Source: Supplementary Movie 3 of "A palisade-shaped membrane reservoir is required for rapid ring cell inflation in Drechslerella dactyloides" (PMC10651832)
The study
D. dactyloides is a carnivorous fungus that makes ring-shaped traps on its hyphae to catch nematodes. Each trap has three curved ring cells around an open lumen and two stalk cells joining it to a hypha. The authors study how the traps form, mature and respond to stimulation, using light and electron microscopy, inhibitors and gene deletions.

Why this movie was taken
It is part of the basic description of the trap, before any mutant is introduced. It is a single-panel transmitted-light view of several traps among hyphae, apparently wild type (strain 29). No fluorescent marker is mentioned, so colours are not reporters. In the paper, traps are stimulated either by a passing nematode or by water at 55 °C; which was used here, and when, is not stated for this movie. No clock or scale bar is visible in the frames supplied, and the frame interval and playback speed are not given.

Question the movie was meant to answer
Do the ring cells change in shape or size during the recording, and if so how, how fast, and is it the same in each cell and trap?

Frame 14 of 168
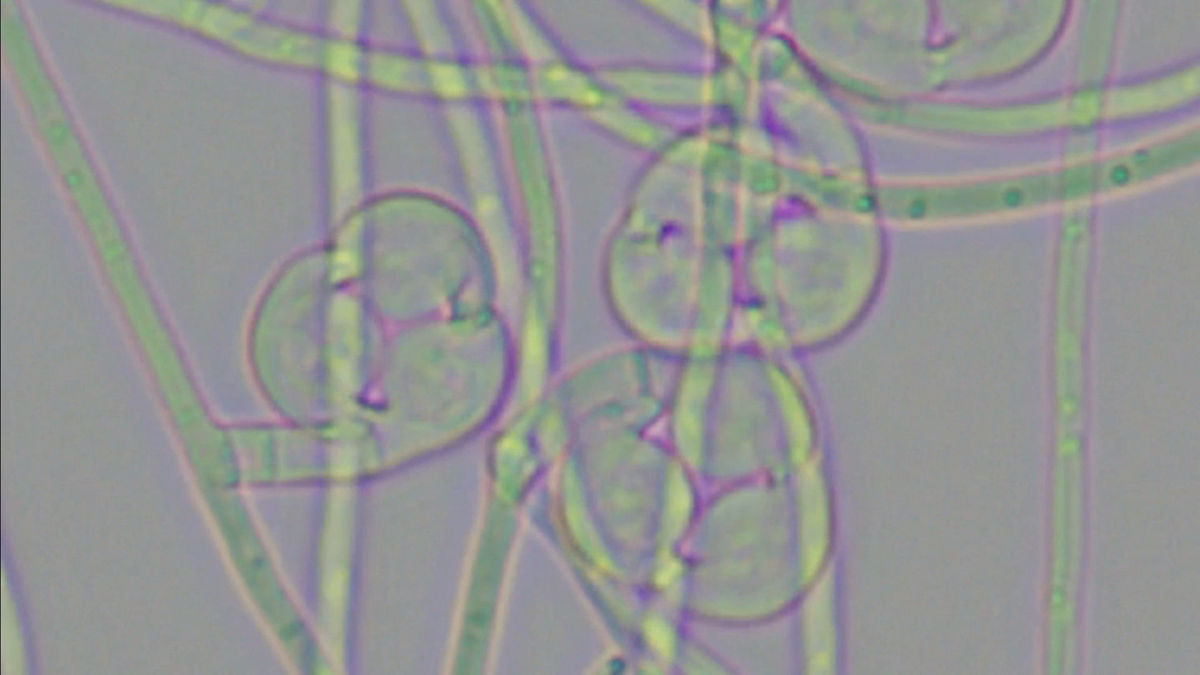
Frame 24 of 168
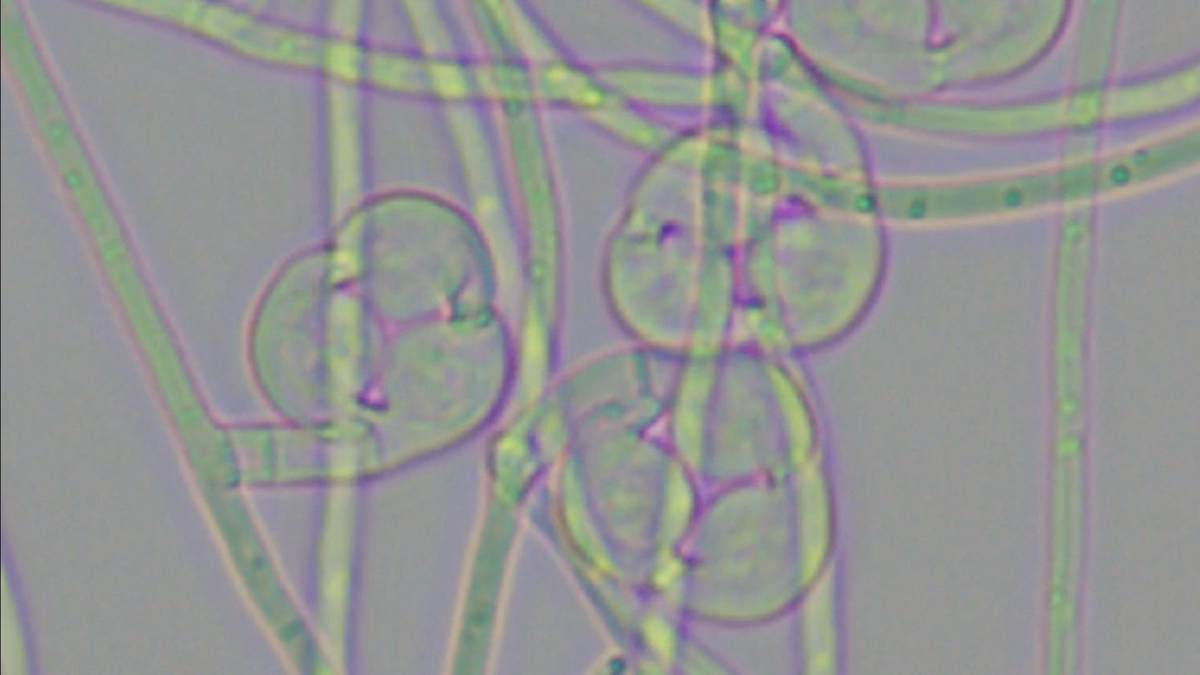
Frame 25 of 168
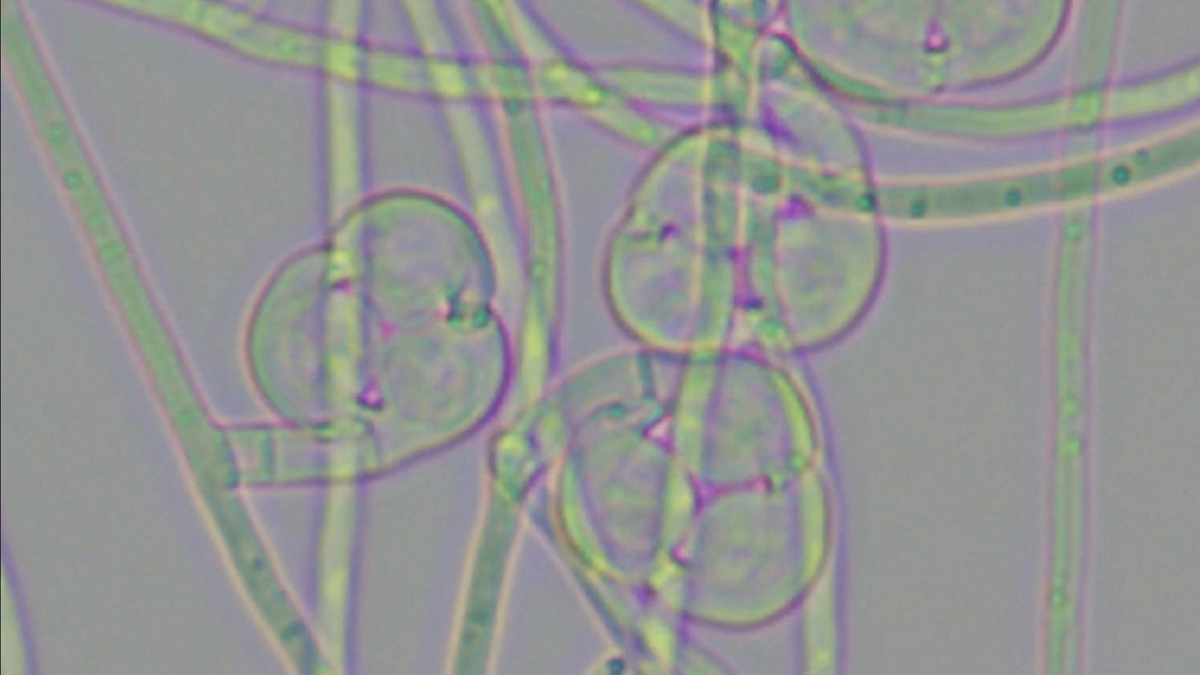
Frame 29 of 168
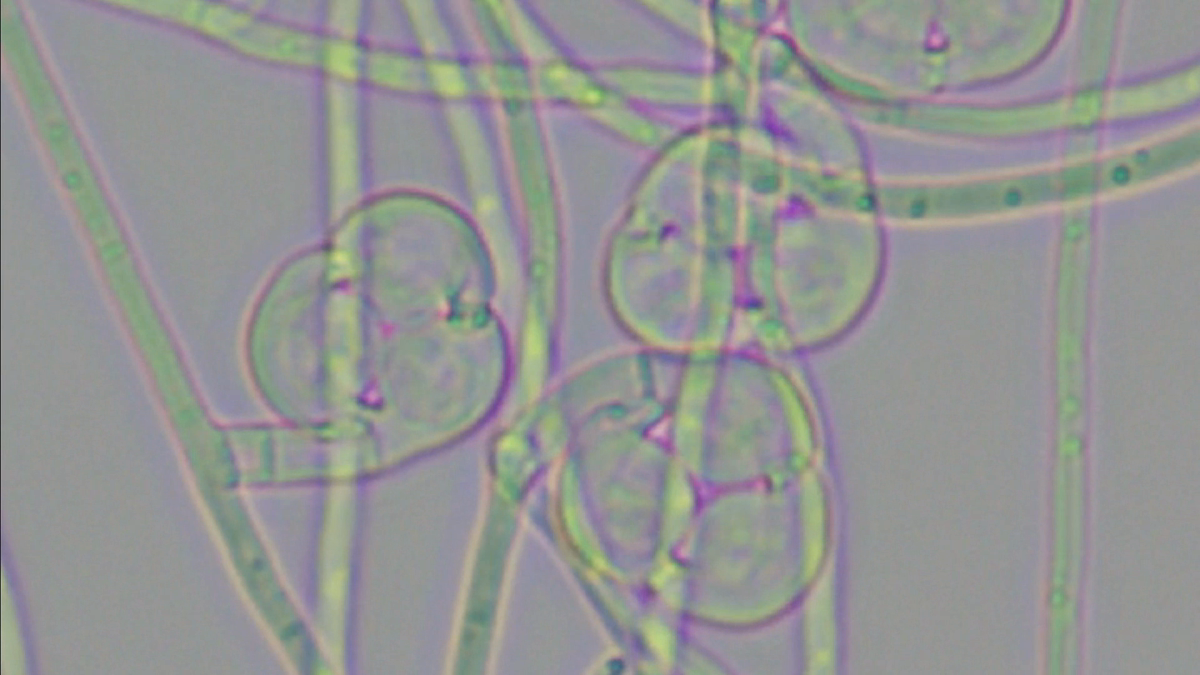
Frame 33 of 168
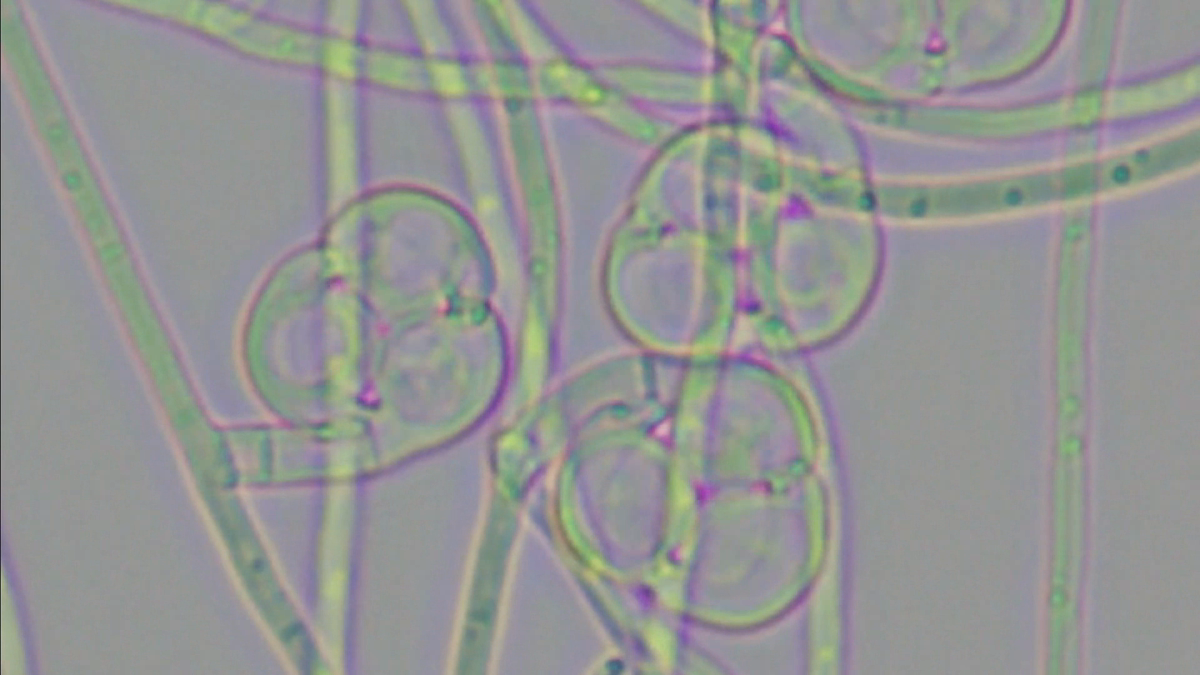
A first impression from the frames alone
Interiors split into clear core and dense rim while outlines barely grow, suggesting water moves from cytoplasm to vacuole after closure. Seen: just after closure the interiors look diffuse and mottled. From frame 33 to 77 a clear core and a sharper, denser-looking rim appear, while trap outlines grow only a few per cent. Established: water entry is thought to drive inflation, and a large vacuole develops after inflation in other work. Inference: water may first dilute the cytoplasm during the fast step, then pass into fusing vacuoles so the cytoplasm becomes concentrated again. That would make the vacuole a second-stage store rather than the starter of closure. Growth in depth is not visible and focus could exaggerate the rim.

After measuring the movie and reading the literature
Closed trap cells form one big vacuole late
After three fungal ring traps snapped shut, 7 of 8 measured cells went from mottled to one clear core inside a rim, about a second later by the paper's own time labels, while the outlines grew only slightly; the same group had already published this late vacuole, and the movie cannot show where its water comes from.

What the movie cannot test comes first: it has no vacuole marker, no depth measurement and no measure of cytoplasmic concentration. The proposed water route therefore stays untested.

Ring traps of Drechslerella dactyloides close when three cells balloon inward. The first reader saw mottled cells just after closure, then a clear core within a rim while outlines barely grew. That is there. Rim-core contrast rose in 8 of 8 measured cells, in three traps of one movie, while background and a far hypha stayed steady. By eye 7 of 8 ended with one dominant core; one cell of the left trap stayed subdivided. Onsets ranged from frame 25 to about 54, which a single focus change would not give. Only about six distinct states lie between frames 14 and 54.

Between opposite edges, the left trap grew about 4% in each direction and the middle trap 5% in height only, so projected area rose about 5-7% in two of three traps. The third gave an unusable width. Evidence against a fixed volume: growth happened in the same frames as the split, lumen remnants were still shrinking, and a hypha beside the lower trap moved and changed focus while two others did not. Partial-sector tracking gave 11-16%, but this was inflated by sideways shift.

The core is almost certainly the large vacuole. The source stains it, sections it and shows nuclei and cytoplasm at the edge. Its Fig. 1f prints this sequence, mottled at 1 s and cored at 2 s. PMC9769606, from the same group, already states that a large vacuole develops within about 2.5 s of inflation and links it to the fusion protein DdVam7. The observation is known.

Mature rings hold many vacuoles before firing (Fig. 2h), so coalescence could produce the core with little water transfer. I favour coalescence as the larger part (about 65%), with more water entry possible.

What is left is modest. Both papers suggest that vacuole formation drives volume increase, yet in these cells the single large vacuole appears after the lumen has nearly closed. This suggests that one large vacuole is not needed to start closure, as do the mutant rings that inflated without one. It does not exclude swelling of many small vacuoles. The other opened movies could not test it (0 of 4). A vacuole-membrane marker with fast 3D imaging would.

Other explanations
1) The reader's two-stage route (water dilutes cytoplasm, then passes to the vacuole, re-concentrating the rim). For: mottled low-contrast phase first; outline area up only about 5-7% in the 2 measurable traps. Against: cytoplasmic concentration not measured; coalescence gives the same picture without net transfer; depth may have changed. About 15% as major contributor.
2) Further external water entering vacuoles, including swelling in depth. For: outlines grow in frames 25-54; neighbouring hypha moves and changes focus; authors regard the vacuole as volume driver. Against: in-plane growth is small. About 25% as important contributor. Rivals 1 and 2 can coexist with coalescence.
3) Focus change only. Against: asynchronous between cells, persists to frame 168, background and far hypha stable, agrees with stained and sectioned cells. Under 5% as whole cause; it may sharpen the rim.
4) Heat injury. The source reports vacuoles and membrane intact after inflation. About 5%; which stimulus was used for this movie was not found.

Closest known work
PMC9769606 (opened; its figures and movies not viewed): same group and species. A large vacuole develops in ring cells within ~2.5 s of inflation (Fig. 4D, Movie S4); assembly is described 'after inflation'; incompletely inflated cells lack it; TEM runs from small vacuoles through irregular spheroids to one large vacuole. It also reports that the few inflated rings of the DdVam7 mutant lack large vacuoles, which already bears on whether a large vacuole is needed. Left as new: outline measured against core formation (2 traps) and cell-to-cell asynchrony (8 cells), neither found in the passages read. Dilution then re-concentration of cytoplasm was not found there either, but is untested here. PMC10651832 (source; opened): Fig. 1f. PMC10607529 (opened by keyword only): nothing on vacuole timing found.

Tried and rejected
Polar outline tracking over partial sectors gave area rises of 11-16%, against 'barely grow'; set aside because opposite edges move the same way and the lower trap's left side was mistraced. Luminance-minimum edge finding with fixed cell centres failed in several cells. Far regions drifted unequally by 0-6 px between frames 25 and 168, so no single registration was used. Focus-only was tested with a far hypha and background and rejected as sufficient. Vacuole volume not estimated because depth is unknown; the speed of closure before frame 14 was not measured. Literature searches found no paper on cytoplasm dilution in these cells.

